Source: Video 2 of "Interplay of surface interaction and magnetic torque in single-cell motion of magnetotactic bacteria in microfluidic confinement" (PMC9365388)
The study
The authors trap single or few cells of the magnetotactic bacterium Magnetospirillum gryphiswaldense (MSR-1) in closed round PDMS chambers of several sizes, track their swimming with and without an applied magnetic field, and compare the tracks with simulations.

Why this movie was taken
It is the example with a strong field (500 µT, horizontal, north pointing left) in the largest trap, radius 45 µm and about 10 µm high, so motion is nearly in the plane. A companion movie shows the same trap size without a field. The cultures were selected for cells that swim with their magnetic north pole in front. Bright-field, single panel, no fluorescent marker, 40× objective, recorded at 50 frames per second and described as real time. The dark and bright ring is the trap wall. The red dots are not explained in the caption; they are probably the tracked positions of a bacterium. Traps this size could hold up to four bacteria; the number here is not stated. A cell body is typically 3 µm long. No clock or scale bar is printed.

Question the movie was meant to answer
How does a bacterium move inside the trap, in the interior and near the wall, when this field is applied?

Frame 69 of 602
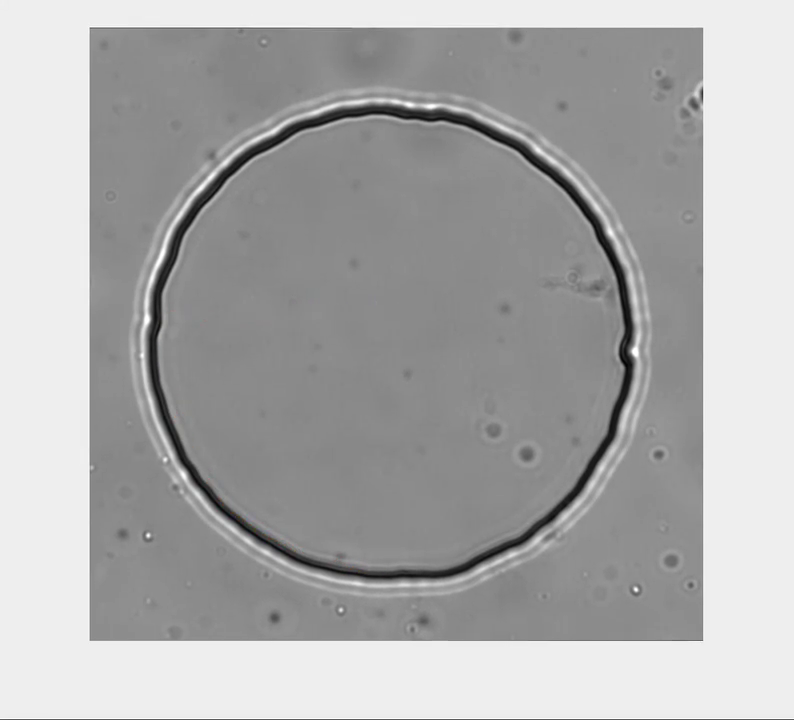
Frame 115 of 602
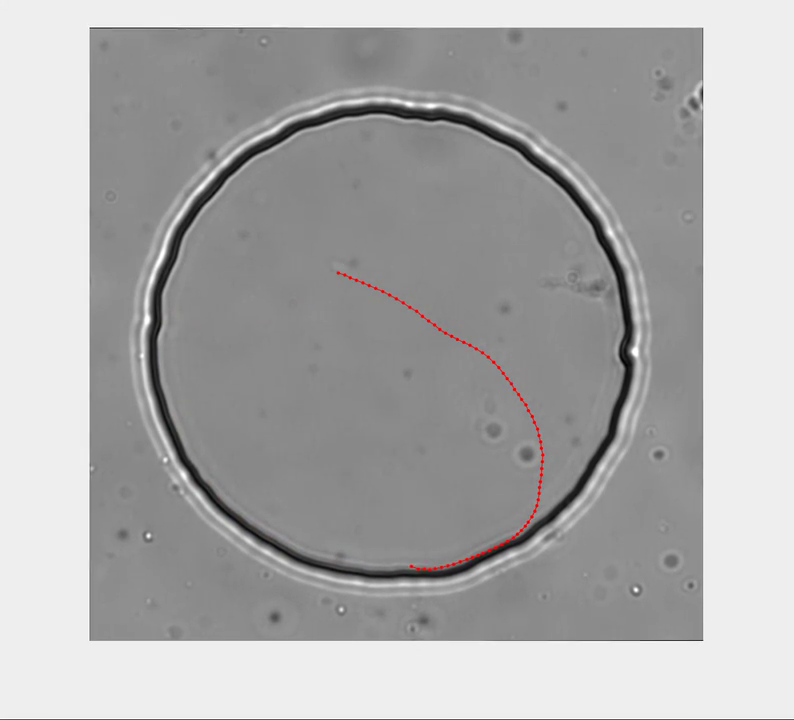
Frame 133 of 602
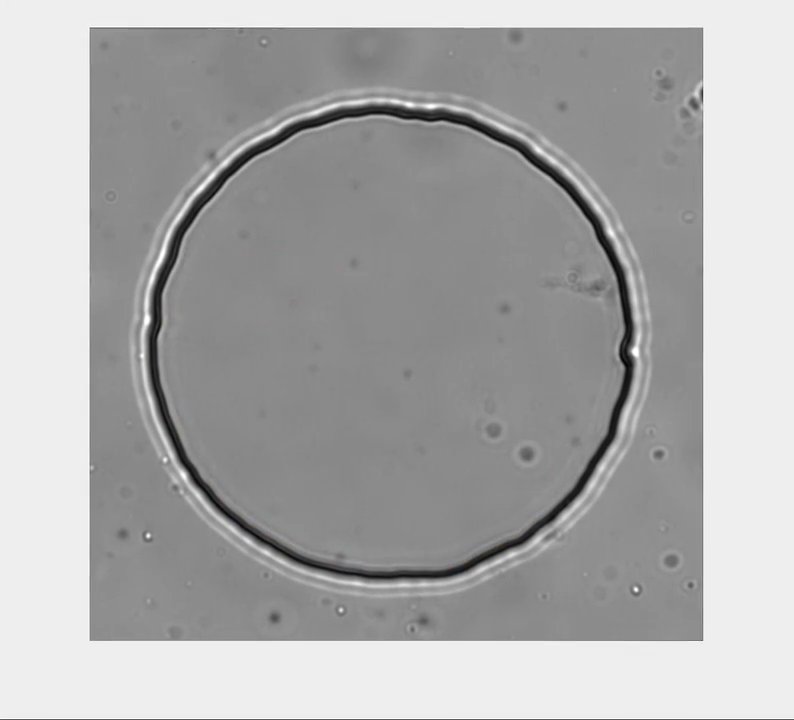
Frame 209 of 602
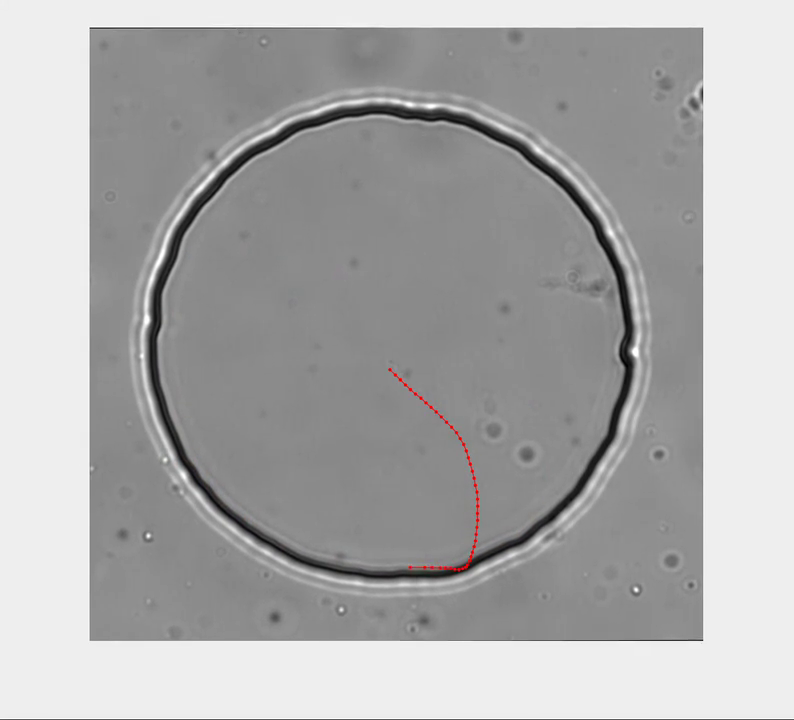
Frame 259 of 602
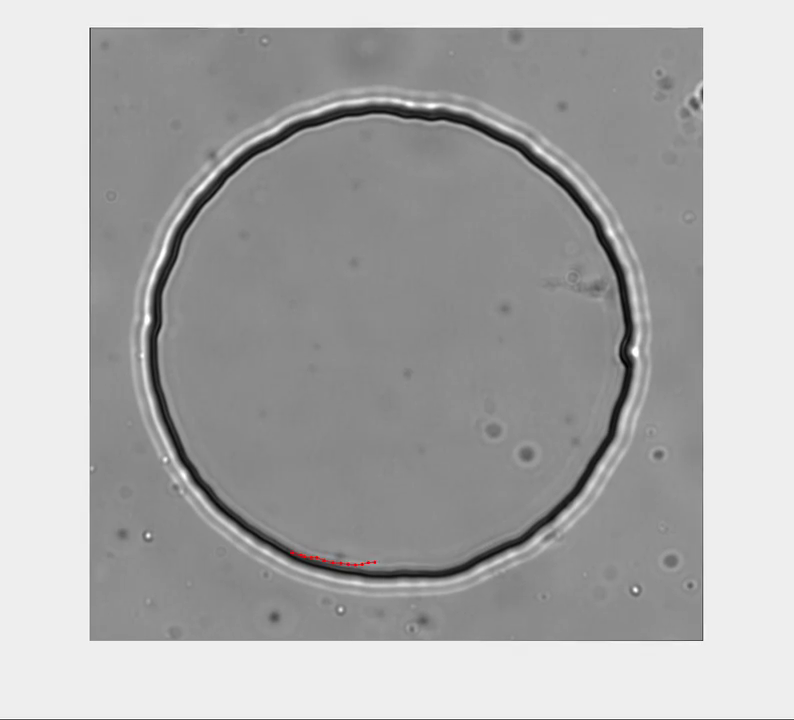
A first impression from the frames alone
U-turn width relative to trap radius may decide whether the cell keeps or flips its circulation direction. Seen: I read the crossfield distance from wall release to next arrival off the contact sheets, taking the trap diameter as 90 µm. The five complete returns come to roughly 50, 40, 70, 15 and 70 µm. The four wide ones carry the cell to or past the level of the north-facing point; it then slides back toward the side it came from and keeps the same loop sense. The one narrow return (391-429) follows the latest release and ends still below that point; the cell slides up and its circulation flips. Inference: the loop acts as a return map. A turn wider than the distance from the release point to the trap midline preserves handedness, and a narrower one reverses it. Established: magnetic U-turn width scales as swimming speed over magnetic rotation rate, so it should fall as the field rises. Trap size and field would then tune between persistent circulation and frequent switching. The notes tie sliding side to wall slope at arrival, but do not link arrival point back to release and turn width.

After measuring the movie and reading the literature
What flips a trapped magnetic bacterium's circling direction
In one movie of one trapped magnetic bacterium, four of five returns across the trap kept the circling direction and the single narrow return reversed it, but a later narrow return in the authors' figure did not reverse it, so turn width alone is not a strict switch.

What goes against the finding comes first. The proposed rule has one flip behind it, and a later narrow return in the authors' own figure did not flip. Whether trap size or field tunes switching could not be tested experimentally with the material here.

A magnetotactic bacterium in a round trap swims toward field-north, meets the wall, slides along it until facing against the field, then peels off and turns back. The question is which way it slides next.

I recovered the drawn track. Five returns are complete, crossing 46, 41, 73, 24 and 67 µm. Four of five kept direction. The narrow one, frames 383-433, flipped it. Parts of the sliding fall in tracking gaps, where direction is inferred from timing at constant speed. The observation stands, with the narrow return measured at 24 rather than 15 µm and one 'wide' return ending exactly at the midline.

A turn wider than the distance to the midline is simply one that arrives past it, so most agreement is geometry. Figure 1-supplement 4 continues the same recording (order read from repeating colours and matched to). The loop starting at frame 577 ends about 5 µm short of the midline, angled upward, and all later loops still leave from the top. One of two narrow returns therefore kept direction.

Heading along the wall at impact matches the next slide in 6 of 6 arrivals, or 7 of 7 with that loop read by eye, against 6 of 7 for the midline rule. The gain is one event, and the test was chosen after seeing the tracks. Release point and the simple turning law do not explain the widths: one cell at one field gives 24 to 73 µm, and the law fits one return of five.

In a simplified model, direction is kept in 4 of 953 loops when turning length is 0.2 of the radius and in 648 of 669 at 0.6; doubling wall torque gives the same pattern. With halved wall torque the flipping regime is lost. The midline test is as good as, or better than, incidence in some settings.

The authors' simulated insets, two lobes at low speed and one lopsided loop at higher speed, agree with a crossover they do not name. Figure 8-supplement 4 is mixed: small traps look one-sided and the 45 µm trap two-sided, yet the latter shows about 10 upper and 4 lower loops, which strict alternation would not give.

Verdict: observation confirmed in one movie; strict rule not upheld; the ratio-controlled crossover is a modelling result awaiting time-ordered tracks.

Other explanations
1. Strict midline return map. For: 5/5 in the movie, counting B's arrival at the midline as a pass. Against: loop F; near-tautology; model short returns that keep (95/116 at ratio 0.5). 10%; useful as an approximation.

2. Release point alone. For: D leaves latest. Against: A leaves at a similar angle (about -46 against -40 deg) but crosses 46, not 24 µm. 5%.

3. Spontaneous reversal of swimming flips the direction in D. For: reversals occur in this species, and frames 435-473 are unseen. Against: D reaches the wall smoothly and leaves as its heading favours. 5-10%.

4. A second bacterium makes the clockwise tracks. For: up to four cells per trap, broken tracks. Against: gap times fit one cell at constant speed; never two tracks drawn together. 5%.

5. Turn width fixed by speed over magnetic rotation rate. Against: one cell, one field, 24-73 µm; sine-torque fit works for 1 of 5 returns (D r2 0.92; A 0.60, E 0.33, C -0.13, B -2.36). Release angle, noise or motion in depth must add.

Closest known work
Nearest opened: PMC9365388, the source. Same recording, same torques and same length ratio, with simulated two-lobed and one-sided paths. Left as new: a per-loop keep/flip count and the model crossover, both small steps.
PMC12440351 (opened, passages): circular pores with the same ratio v/(r*gamma), used for passage between pores; treats wall scattering as random.
PMC12045620 (opened, passages): MSR-1 slides along obstacles and leaves tangentially along the field; trapping, no loops.
PMC6841940 (abstract only): collective rotation in droplets.
PMC12478192 (abstract only): active billiards without a field.

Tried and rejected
Detecting the bare cell in tracking gaps: failed, residuals are fixed debris; this absence means nothing.
One sine-torque law for all turns: fits 1 of 5 well.
Absolute speed: about 107 µm/s if each movie frame is one camera frame, about 55 if two, as figure dot spacing suggests; dot counting did not settle it. Only lengths are used.
Weak wall torque (0.5): no near-certain-flip regime, cells stuck. Unfinished R=45 runs at strengths 1 and 2 were completed in a check.
Reading flips from figures of other traps: no time order.
A plot in a check crashed, redone in a check. Searches in checks found no keep/flip rule in open titles and abstracts.

